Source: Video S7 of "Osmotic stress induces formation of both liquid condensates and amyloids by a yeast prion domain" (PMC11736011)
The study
Sup35 is a yeast translation termination factor that can also behave as a prion. The authors express fluorescently tagged parts of Sup35 from several yeast species in Saccharomyces cerevisiae, expose the cells to hyperosmotic solutions, and examine the state of the protein by fluorescence microscopy and biochemistry.

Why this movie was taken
It follows individual living cells during continued stress. The cells are S. cerevisiae with no pre-existing prions ([psi- pin-]) and lacking the chromosomal Sup35NM-coding region (sup35-ΔNM). They overproduce the N and M domains of Sup35 from a distantly related yeast, Ogataea methanolica, fused to YFP (shown in green), from a copper-inducible promoter in medium with 100 µM CuSO4. They are kept in 1 M KCl. Single fluorescence panel, time-lapse; the legend gives one frame every 10 min for a total of 90 min, so each image is held for many video frames. No clock or scale bar is visible in the frames supplied.

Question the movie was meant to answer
How is the YFP-tagged protein distributed inside individual cells during prolonged hyperosmotic stress, and does that distribution change over time?

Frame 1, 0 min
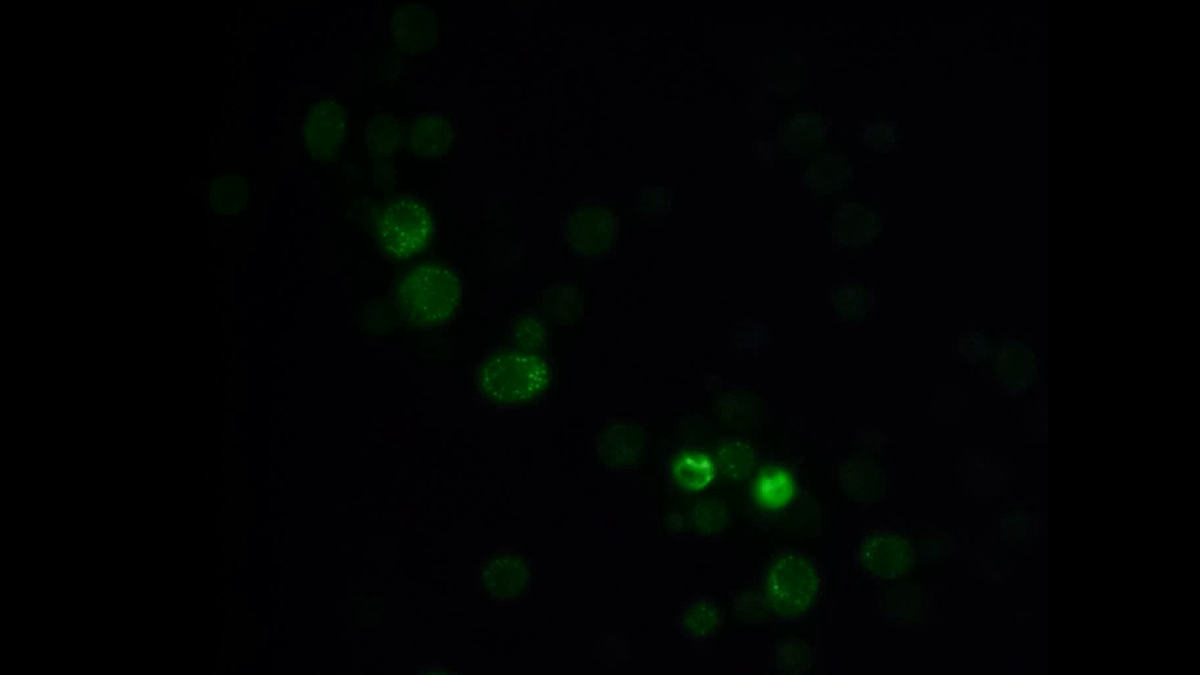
These yeast cells terminate translation with the C-terminal domain of their own Sup35, because the chromosomal NM region is gone. The copper-induced O. methanolica NM-YFP is therefore an added reporter with no termination role. In S. cerevisiae Sup35, N is the prion-forming domain and the charged M domain helps keep the protein soluble; with no prions present at the start, there should be no pre-existing template for aggregation. In yeast generally, 1 M KCl draws water out, shrinking and crowding the cytoplasm, until Hog1 signalling drives glycerol accumulation and volume recovers. The experiment asks whether NM changes its assembly state under this stress and whether that state lasts.

At this first time point, NM is already partly clustered: many moderately expressing cells hold numerous small foci over a dimmer dispersed pool. In several, the foci lie toward the periphery around a darker interior, probably the vacuole. Two small cells contain far more NM-YFP, one as thick curved bands around dark spaces, the other nearly filled. The bands could be assemblies, or cytoplasm squeezed around vacuoles. Uneven expression probably reflects plasmid copy number. Fluorescence alone cannot tell reversible condensates from amyloid, and without a pre-stress frame, the foci cannot be attributed to KCl.

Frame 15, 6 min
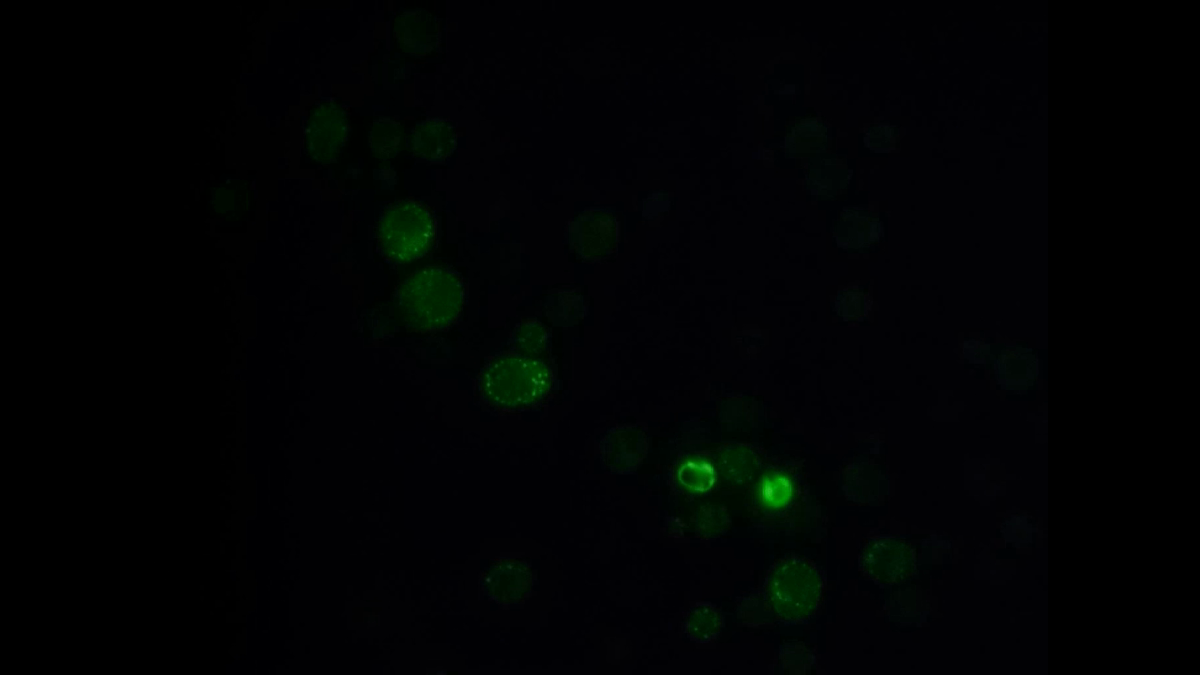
Over the first imaging interval, the clustered NM persists: the moderately expressing cells still hold many separate foci over a dispersed pool, with no general dissolution or collapse into one large aggregate. In the oval cell, the foci trace the cytoplasmic edge, with a cluster kept at one end. That layout fits small assemblies confined to cytoplasm around a large vacuole. Most cells lose about 15-25% of their fluorescence, including dim cells with no clear foci, so a fainter haze between foci is not evidence that NM has left the dispersed pool to join them. Bleaching, focus or exposure could cause this; so could salt entry or acidification, because EYFP responds to chloride and pH (PMC4047046), though the YFP variant here is not stated.

The two NM-rich cells change most. The banded one now shows a nearly continuous rim around one dark interior, and the formerly filled one reveals a rim around a dimmer centre. This makes cytoplasm wrapped around vacuoles more plausible, although an NM assembly lining that space remains possible. Both look slightly smaller while the oval cell keeps its size, so there is no sign of shared shrinkage; less out-of-focus glow may contribute.

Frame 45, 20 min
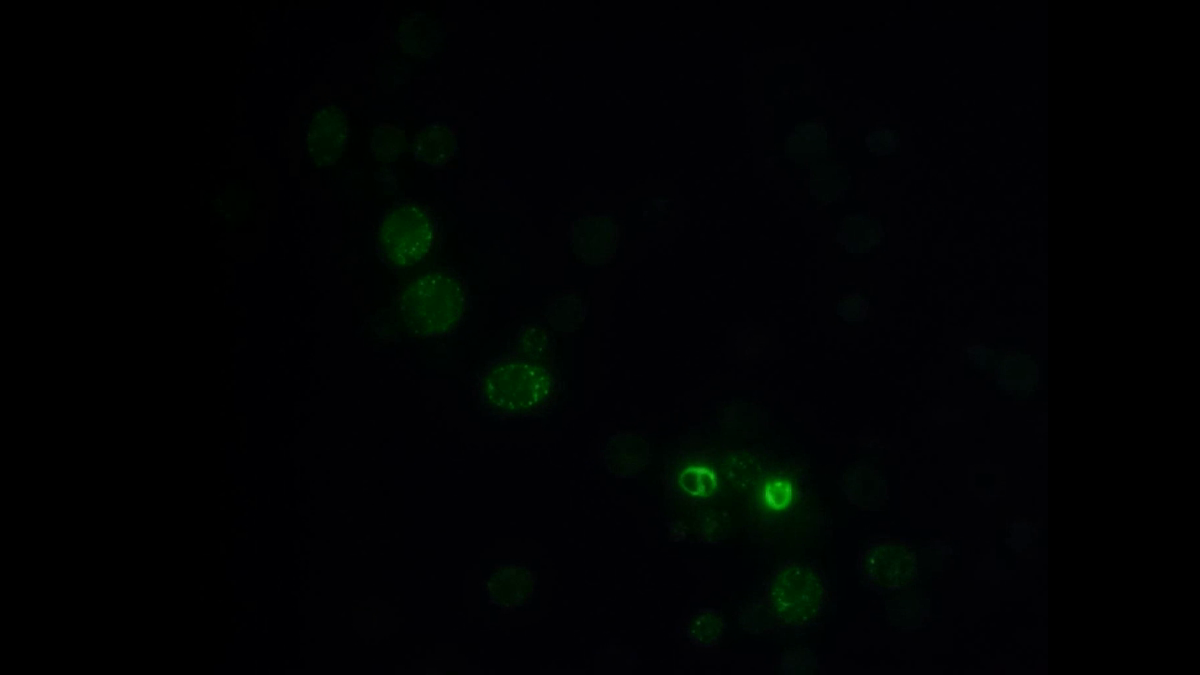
NM stays clustered through 20 minutes: the moderately expressing cells keep many small foci, still peripheral in the oval cell, without dissolving them or merging them into one large deposit. Individual foci cannot be matched between frames, so persistence of the pattern does not show that each assembly is static. The dim cell between the two NM-rich ones now has sharper foci over a weaker dispersed pool, but the pool fades in almost every cell, to about 70% of its starting signal in the moderate expressers. NM moving into assemblies therefore cannot be separated from bleaching, exposure, focus or reversible quenching of YFP. In the large round cell, one group of foci has drawn out into a short streak. Another dim cell, away from the groups, keeps only a faint focus at its edge.

In the banded NM-rich cell, a strand now crosses the dark interior and joins the rim on both sides. It could be cytoplasm between two vacuolar lobes; yeast vacuoles fragment within 10 minutes of salt addition and usually recover later (PMC3562189). A different optical section or an NM bundle could look the same. Its NM-rich neighbour shows a clearer cup-shaped rim. Neither cell shrinks further, so progressive water loss is not evident.

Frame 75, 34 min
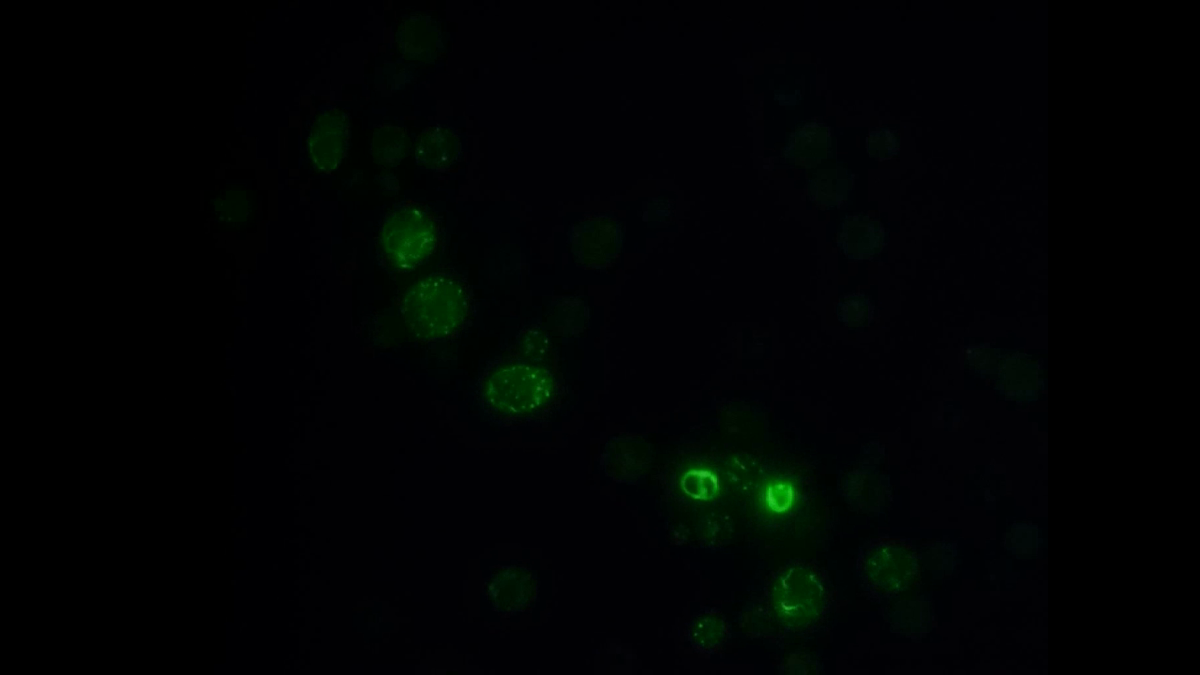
NM now changes shape in some cells, from separate dots into elongated strands. In the large round cell near the NM-rich pair, many scattered foci give way to a few bright, curved filaments along the periphery, the strongest where a short streak already lay at 20 minutes. A cell beyond the oval one gains similar streaks, and the dim cell between the NM-rich ones now holds short rods. The oval cell keeps its dots, so the switch is not synchronous and does not simply follow expression level, as expected if it begins with a rare nucleation event.

Foci probably join or feed monomers into growing fibre bundles, although NM lining a membrane could look similar. Overproduced S. cerevisiae Sup35 NM forms ribbons and rings during prion induction, usually with [PIN+]; these cells lack it. Shape alone does not prove amyloid.

The NM-rich cells keep their rims and crossing strand. My earlier preference for cytoplasm around vacuoles now looks less secure: these could be the same assemblies at higher concentration.

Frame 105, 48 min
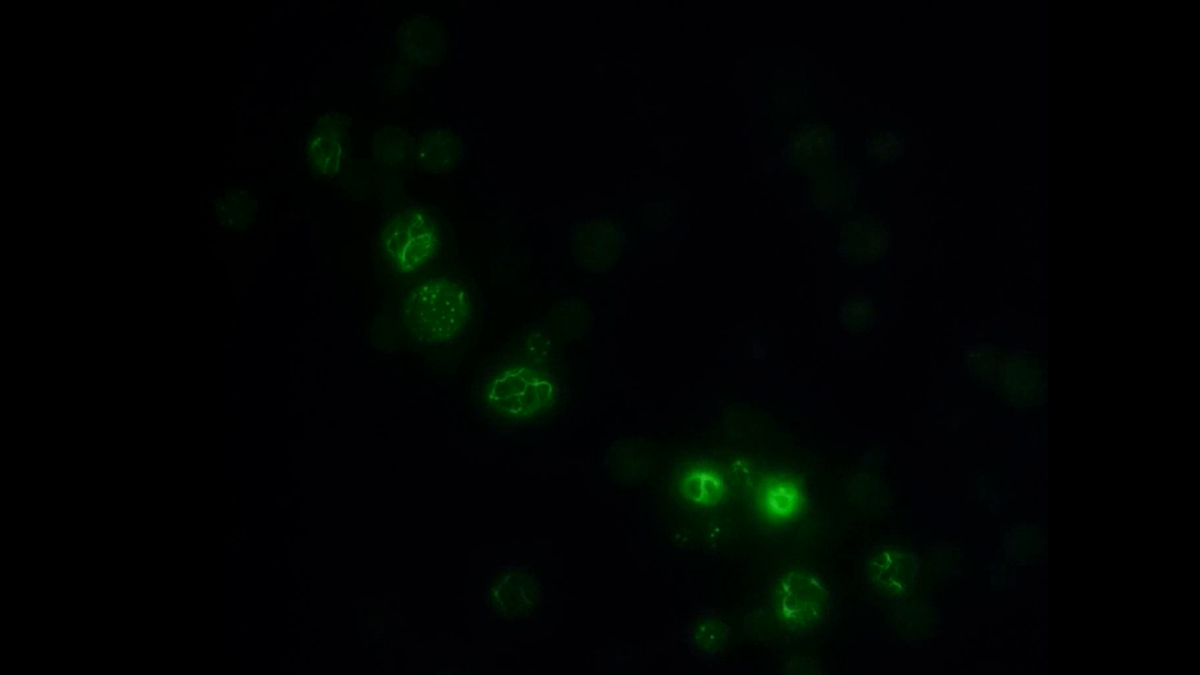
NM's conversion from dots to filaments spreads to more cells. The oval cell, still dotted at 34 minutes, now holds a branching network and few separate foci. The cell to the right of the large round one has branched strands, thickest where NM had gathered into clumps at 34 minutes, and the streaked cell beyond the oval one gains longer, joined filaments. A dim, isolated cell shows faint threads; one passes through the edge focus it has held since 6 minutes, so a focus may have seeded it. High expression is not required. The cell beside the oval one keeps about two dozen dots but gains one short streak at its edge. Dots this sharp beside networks make a field-wide focus shift an unlikely full explanation.

Foci vanishing as filaments appear suggests they fuse or feed fibre growth; once nucleated, a cell probably converts within one or two intervals. Cells do not visibly shrink, so renewed water loss is an unlikely trigger. The mesh could be crossing bundles or NM along membranes, and its amyloid nature remains unproven.

The NM-rich cells are blurrier, consistent with defocus, but keep the crossing strand and ring.

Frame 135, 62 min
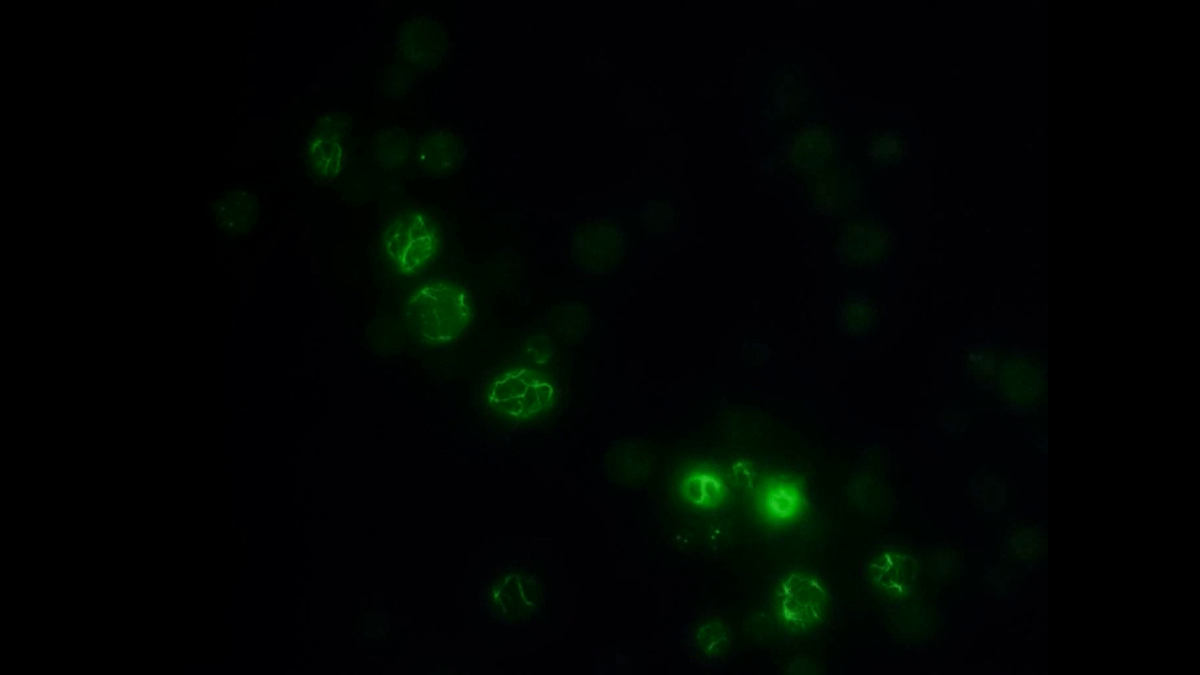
NM's conversion now reaches most of the brighter dotted cells. The cell beside the oval one, the clearest holdout at 48 minutes, has lost nearly all of its roughly two dozen foci and holds fine threads with brighter bundles at its edge, one where a short streak had already formed. The small cell below the large round one and the small one touching the oval cell also trade dots for curved strands. Foci vanishing throughout a cell within one interval suggests that filaments are the more stable state and take up NM from dots, though end-to-end joining of dots is also possible. The haze between filaments does not fall in the cells measured, so the movie does not show the dispersed pool being drained.

In cells that converted earlier, the main filaments keep their layout while finer branches appear, most clearly in the large round cell; the dim isolated cell's faint threads become strong, joined strands. NM therefore probably adds to a fairly rigid scaffold, unlike a liquid condensate that would round up. Such persistence fits amyloid-like fibres but does not prove them. Cells without filaments brighten too, so brightness alone cannot measure growth.

The faint foci below the banded cell remain dots, perhaps because nucleation has not yet happened there. The NM-rich cells keep their strand and ring.

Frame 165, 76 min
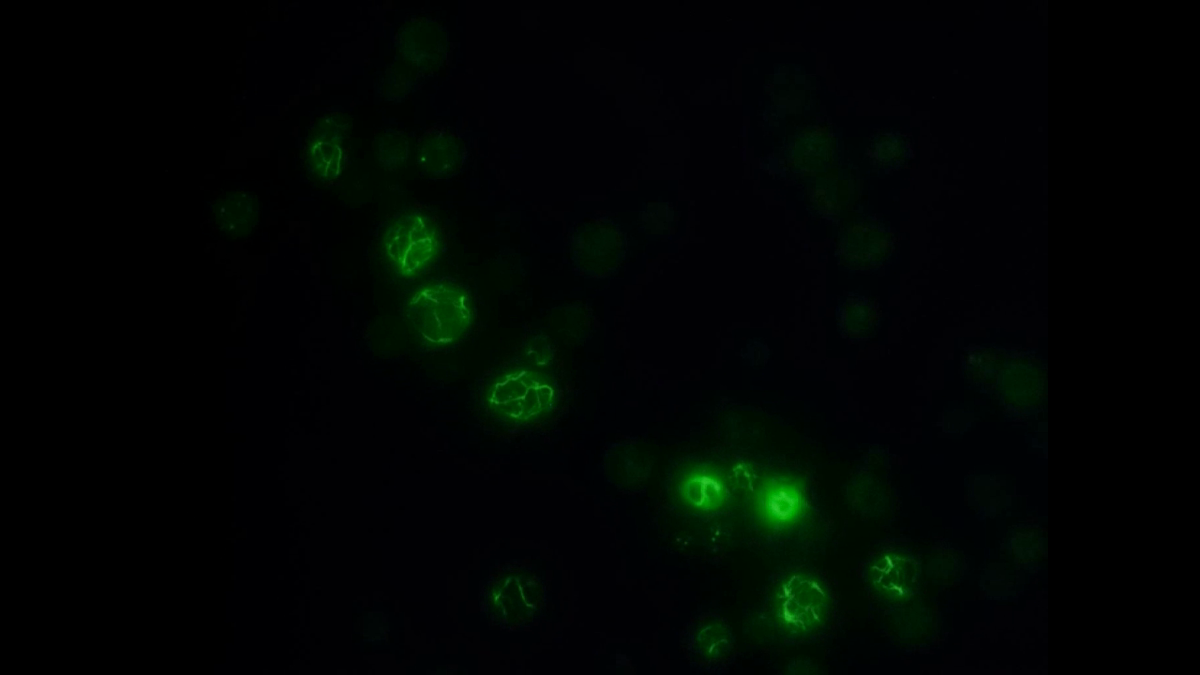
NM's rapid conversion has given way to a stable state: no further cell visibly completes the switch from dots to filaments, and none dissolves its network. Main branches keep almost exactly the same layout in the oval cell, the large round cell and its right-hand neighbour. In the most recent convert, beside the oval cell, the edge bundles and one inner strand stand out more clearly. Filaments that hold position for another interval without rounding up or collapsing fit a solid, probably cross-linked or anchored scaffold. Conversion may have slowed because most of the brighter cells have already switched. Exhaustion of free NM is not shown: the haze between filaments has not dropped appreciably, although it mixes unassembled NM with out-of-focus fibres. Cells without filaments are also much brighter than at 20 minutes. Continued NM-YFP production, relief of YFP quenching or an imaging change could each explain this shared rise.

The few foci below the banded cell stay in nearly the same arrangement, so they too seem relatively immobile; one now looks slightly drawn out. The NM-rich cells keep their strand and ring. That durability matches amyloid-like fibres, but without salt removal or biochemical tests it proves neither amyloid nor irreversibility.

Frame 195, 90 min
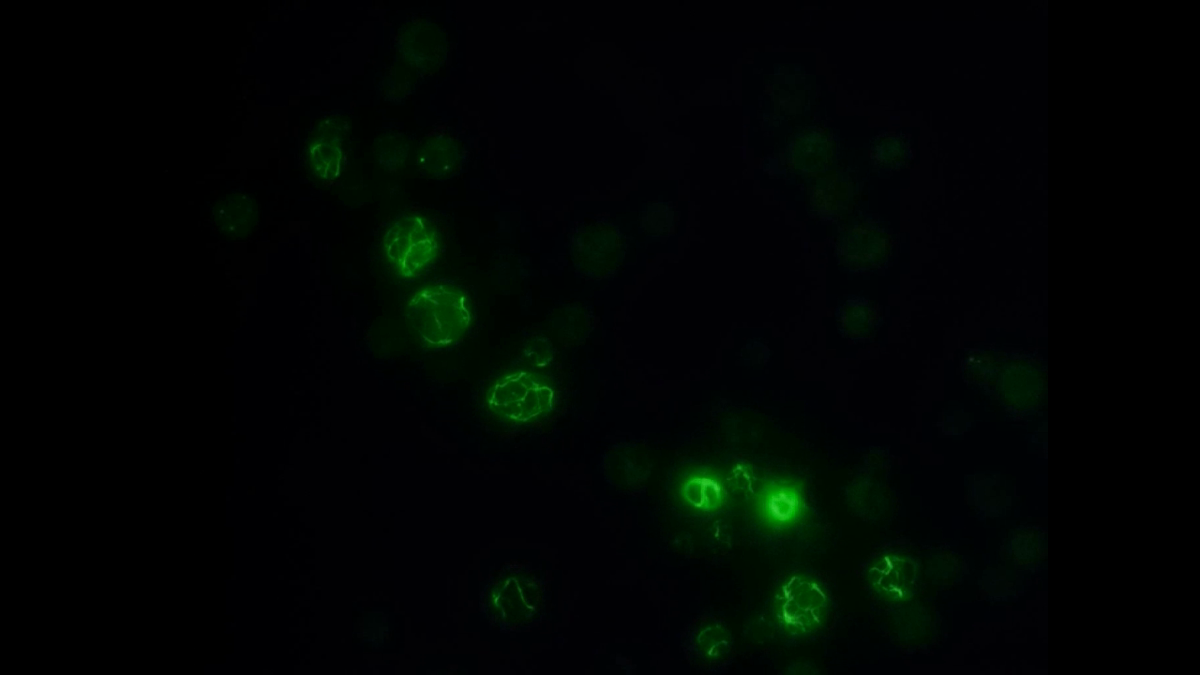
NM conversion has not fully stopped: one of the faint cells below the banded cell, with distinct dots since 20 minutes, now holds a short rod with faint threads where its brightest focus lay. That again fits a focus seeding a filament. Its dim neighbour loses its sharp dots to a weak haze, where thin fibres may be unresolved or the foci may have left the focal plane. A dim cell farther away still shows only isolated dots, although its overall signal is close to that of the dim cell that formed threads by 48 minutes. NM supply alone therefore does not set when a cell converts, as expected if each cell waits for a chance nucleation event.

Elsewhere, established networks persist. The oval cell and large round cell keep their main branches and junctions, and the banded cell keeps its ring and crossing strand, now slightly sharper, probably through better focus. Most of the brighter cells thus end the movie with durable NM filaments over a remaining haze, with no visible return to dots. This favours a solid, amyloid-like assembly over a liquid condensate, but because KCl was never removed, reversibility remains untested.

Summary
*O. methanolica* NM-YFP, made as an added reporter in prion-free yeast, moves from many small foci to filament networks during sustained 1 M KCl. From 0 to 20 minutes, most moderately expressing cells hold scattered foci over a dispersed pool. Two NM-rich cells differ: one is banded at the start, the other nearly filled, and both show rims from 6 minutes. At 34 minutes the first cells form curved filaments; by 48 minutes the oval cell holds a network, and by 62 minutes most brighter cells have converted. The main branches then keep their layout to the end, while a few dim cells convert late or keep dots.

The uneven timing suggests a rare nucleation step in each cell. Several filaments start where a focus or short streak already lay, so foci may seed them, then feed growth or join end to end. Persistence without rounding up favours a solid, amyloid-like scaffold, but does not prove amyloid. Cells do not visibly shrink as they convert, so fresh water loss is an unlikely trigger. Fluorescence falls by about 30% to 20 minutes in the moderately expressing cells, then rises in nearly all cells, converted or not; imaging, YFP quenching and new synthesis cannot be separated.

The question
The movie clearly shows that NM distribution changes during sustained stress in most brighter cells: foci plus a dispersed pool at 0 and 20 minutes, a shift to filaments in different cells from 34 to 62, and stable networks at 76 and 90. The cell beside the oval one gives the clearest pair: dots with one edge streak at 48 minutes, filaments at 62. The order is secure but the clock is approximate: eight distinct images are shown, whereas 10-minute spacing over 90 minutes needs ten, as in the companion movie of the N domain. Eight images at that spacing would span 70 minutes.

It only partly answers why. Without a pre-stress frame, an unstressed control or salt removal, it cannot show that KCl caused the foci or filaments, or whether they are reversible. For overproduced *S. cerevisiae* NM, foci are very rare without stress and strongly promoted by KCl (PMC13566377). In the companion FRAP movie, a KCl-induced focus of that protein regains roughly 60-65% of its signal after bleaching, so such foci can be dynamic; the *O. methanolica* foci were not tested here. Single focal planes leave dim cells and the NM-rich cells ambiguous.

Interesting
1. About two dozen foci disappear throughout a cell between consecutive images. A single nucleation event might trigger conversion of the whole cell. I am fairly confident of the switch, less so of its mechanism: during prion induction by *S. cerevisiae* NM, several early foci can coalesce into one line, and lines grow from both ends (PMC5427932). Faster three-dimensional imaging with a photoconvertible NM tag could distinguish joining of foci from monomer transfer.

2. Filament networks often run along the cell edge and keep their junctions. They may be anchored to membranes or cross-linked, or simply confined by a large vacuole. Confidence is moderate for stability, low for anchoring. Markers for vacuole, ER and actin, with FRAP, would test this.

3. The NM-rich cells show bands or rims before foci elsewhere become filaments. High concentration may have caused assembly before imaging, perhaps before stress, or cytoplasm may merely surround vacuoles. The crossing strand lasts from 20 minutes to the end, whereas salt-induced vacuole fragmentation is usually transient (PMC3562189), and an N-domain cell in the companion movie turns foci into a similar rim and inner loop; both lean slightly toward assembly. Confidence is low. Pre-stress imaging with a free cytosolic marker and vacuole dye would separate these; a soluble marker following the same strand would argue against assembly.

